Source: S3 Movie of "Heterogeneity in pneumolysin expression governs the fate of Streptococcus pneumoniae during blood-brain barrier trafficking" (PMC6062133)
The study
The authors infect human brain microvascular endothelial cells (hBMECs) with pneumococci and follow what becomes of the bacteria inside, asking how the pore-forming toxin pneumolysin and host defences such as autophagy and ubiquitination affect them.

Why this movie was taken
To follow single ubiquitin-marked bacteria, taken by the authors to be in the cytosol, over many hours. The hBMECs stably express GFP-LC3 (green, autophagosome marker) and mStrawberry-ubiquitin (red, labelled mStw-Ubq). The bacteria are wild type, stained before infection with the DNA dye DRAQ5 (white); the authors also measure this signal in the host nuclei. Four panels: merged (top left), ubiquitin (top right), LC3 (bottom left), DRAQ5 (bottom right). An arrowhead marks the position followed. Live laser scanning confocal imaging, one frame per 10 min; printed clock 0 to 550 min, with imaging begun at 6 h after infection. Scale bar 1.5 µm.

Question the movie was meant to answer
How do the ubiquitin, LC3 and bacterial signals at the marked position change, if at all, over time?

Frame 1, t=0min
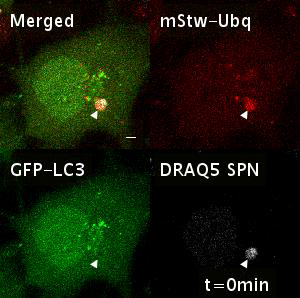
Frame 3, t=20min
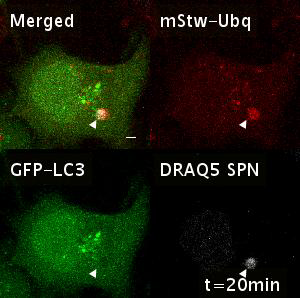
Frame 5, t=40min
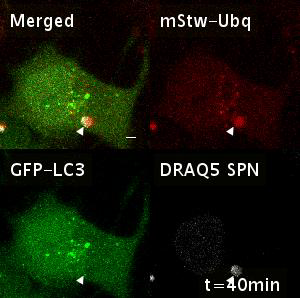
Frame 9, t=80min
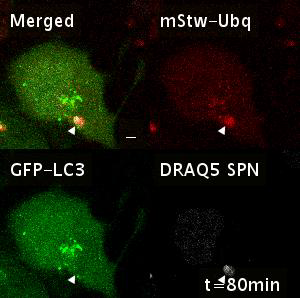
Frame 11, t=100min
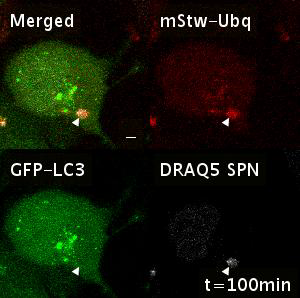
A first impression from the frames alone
The bacterium loses more than half its DRAQ5 under a stable ubiquitin tag before any LC3 coat is visible. Seen: bacterial DRAQ5 falls steadily to about 40% of its start by 140-160 min and its core narrows. mStrawberry-ubiquitin keeps its size and brightness, and no LC3 rim is present. A ubiquitin-positive target dimming first and acquiring LC3 later is not the expected tag-capture-digest order. Inference: DNA loss, dye leakage or autolysis began in the cytosol or in a damaged vacuole, and LC3 arrived at an already damaged bacterium. DRAQ5 bleaching cannot be excluded from this bacterium alone.

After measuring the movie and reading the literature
Tagged bacterium dims before its LC3 coat appears
In one movie, a single ubiquitin-marked pneumococcus lost about half of its DNA-dye signal before an LC3 coat began to form; the authors' own Figure 5B plots this, and bleaching, dye leakage and true bacterial breakdown were not separated.

The tests that would settle the cause could not be run: no z-stack, no viability or envelope marker, and no unsaturated untagged bacterium with a secure identity in this movie. The one control available, untagged bacteria in S4, came out mixed. The claim kept is therefore narrow: in 1 of 1 marked bacterium, about half of the dye signal went before a sustained LC3 rise.

The fading is real. Integrated DRAQ5 drops to 50% by 120 min and 31% by 160, mostly as the stained area shrinks. It then recovers to about 40% by 250 min, with ubiquitin dipping and recovering too, so some of the 140-180 min dip may be focus. Ubiquitin is only roughly constant. LC3 is not absent to 160 min: it rises from about 120-140 min, with a partial rim at 170-180. The sector test for LC3 is imperfect, since a few early frames pass in up to five of eight sectors.

Was the bacterium being destroyed before LC3 came? In S4 a ubiquitin-marked body fades to 0.24 by 160 min with no LC3 coat in any of 25 frames. Of three ubiquitin-low neighbours, two fade more slowly (0.77, 0.65) and one almost as much (0.35); by 220 min all three have reached 0.18-0.32 against 0.15. A shared loss is therefore present and could be bleaching, dye exchange or focus. Against bleaching as the whole cause, S3 DRAQ5 is flat from 190 to 300 min under the same imaging. Host nuclei take up dye and change more than eightfold, so leakage without DNA loss stays open. I put tag-specific damage contributing to the loss at about 45%, and DNA breakdown dominating at about 25%. Cause, killing and cytosolic location are untested.

The source paper already plots this bacterium. Figure 5B shows its signal falling from about 2.2 to 1.65 by 160 min while LC3 stays below cytosol until about 140 min; ubiquitin falls as well. The paper also reports that 63% of 41 ubiquitinated bacteria fade without LC3 and that MG132 raises survival. Figures 3 and 6, S6 Fig and the supplement table add nothing on the order. I found no remark that the 'LC3-dependent' example was half faded before LC3 arrived.

Nearest other opened work, PMC10032600 and PMC6957511, concerns ubiquitin targeting and sequential LC3 on pneumococci, not this timing. What remains is a caution about a label, from one bacterium. Unsaturated untagged controls, a genetic reporter and LC3-deficient cells would test it.

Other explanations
1. Bleaching or other loss common to all stained bacteria, as the main cause: ~30%. For: 3 of 3 untagged S4 bacteria dim to ~0.2-0.3 by 220 min. Against: S3 plateau at 190-300 min; A and B slower to 160 min; host nuclei do not dim early, though free dye may replenish them.
2. Reversible DRAQ5 leaving bacteria for medium or host nuclei without DNA loss: ~30%, overlapping with the best explanation if the envelope is damaged. For: nuclei brighten in S3 (7.9 to 67) and early S4 (7.7 to 24). Against: the large S3 nuclear rise comes after 300 min, not during the early bacterial loss.
3. Axial movement as main cause: ~15%. For: the cell rounds at 130-180 min and DRAQ5 and ubiquitin partly recover afterwards. Against: the fall begins in the first hour with much smaller red change.
4. LC3 membrane out of plane during the loss: ~20%, affecting the order rather than the fall. Methods state optical sectioning but stacks are not supplied.
5. Earlier LC3 coat lost before 6 h p.i.: not testable; LC3-delocalised pneumococcal vacuoles are described in MEFs (PMC6957511).
Probabilities overlap.

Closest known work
PMC6062133 (source; passages and figures opened): same bacterium, same three curves. It does not discuss the order and labels the case LC3-dependent. Nothing in the observation remains new beyond reading that label critically.
PMC10032600 (passages opened): ubiquitination of bacterial surface proteins by SCF-FBW7; ubiquitin chains direct bacteria to autophagy or proteasome. The passages read give no time course of bacterial DNA dye against LC3.
PMC6957511 (passages opened): sequential gain and loss of LC3 on pneumococcal vacuoles in MEFs within ~3 h; no dimming of the bacterium measured in the passages read.
PMC12758243 and PMC5500369: abstracts only; non-canonical LC3 on pneumococci in zebrafish; defective xenophagy of group A Streptococcus in endothelial cells.
A p97/VCP route for lysing ubiquitinated bacteria is a memory lead only; two searches (20, 29) did not find it.

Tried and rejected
S3 in-field bleaching control: a left-edge object reads 115 at 90 min and 103 at 160 (3x3 peak), but it is cut by the edge and its red differs (167 vs 35), so identity is uncertain. Nuclear normalisation: nucleus changes more than eightfold. Raw sums of untagged S4 bacteria (-27, -26, -51% at 160 min) understate early loss because pixels are saturated; replaced by area at threshold, itself noisy. The S4 tagged value at 130 min is a masking artefact beside a bright neighbour and lowers the 120 min average. S4 untagged A may be changing orientation (sum rebounds to 8.5 at 170 min). Frame differencing shows no repeated frames. S2: marked bacterium fades after Gal8 loss, but many others dwindle too, by eye. Physical size not used: scale bars are 1.5 um in the movie and 2 um in the figure.

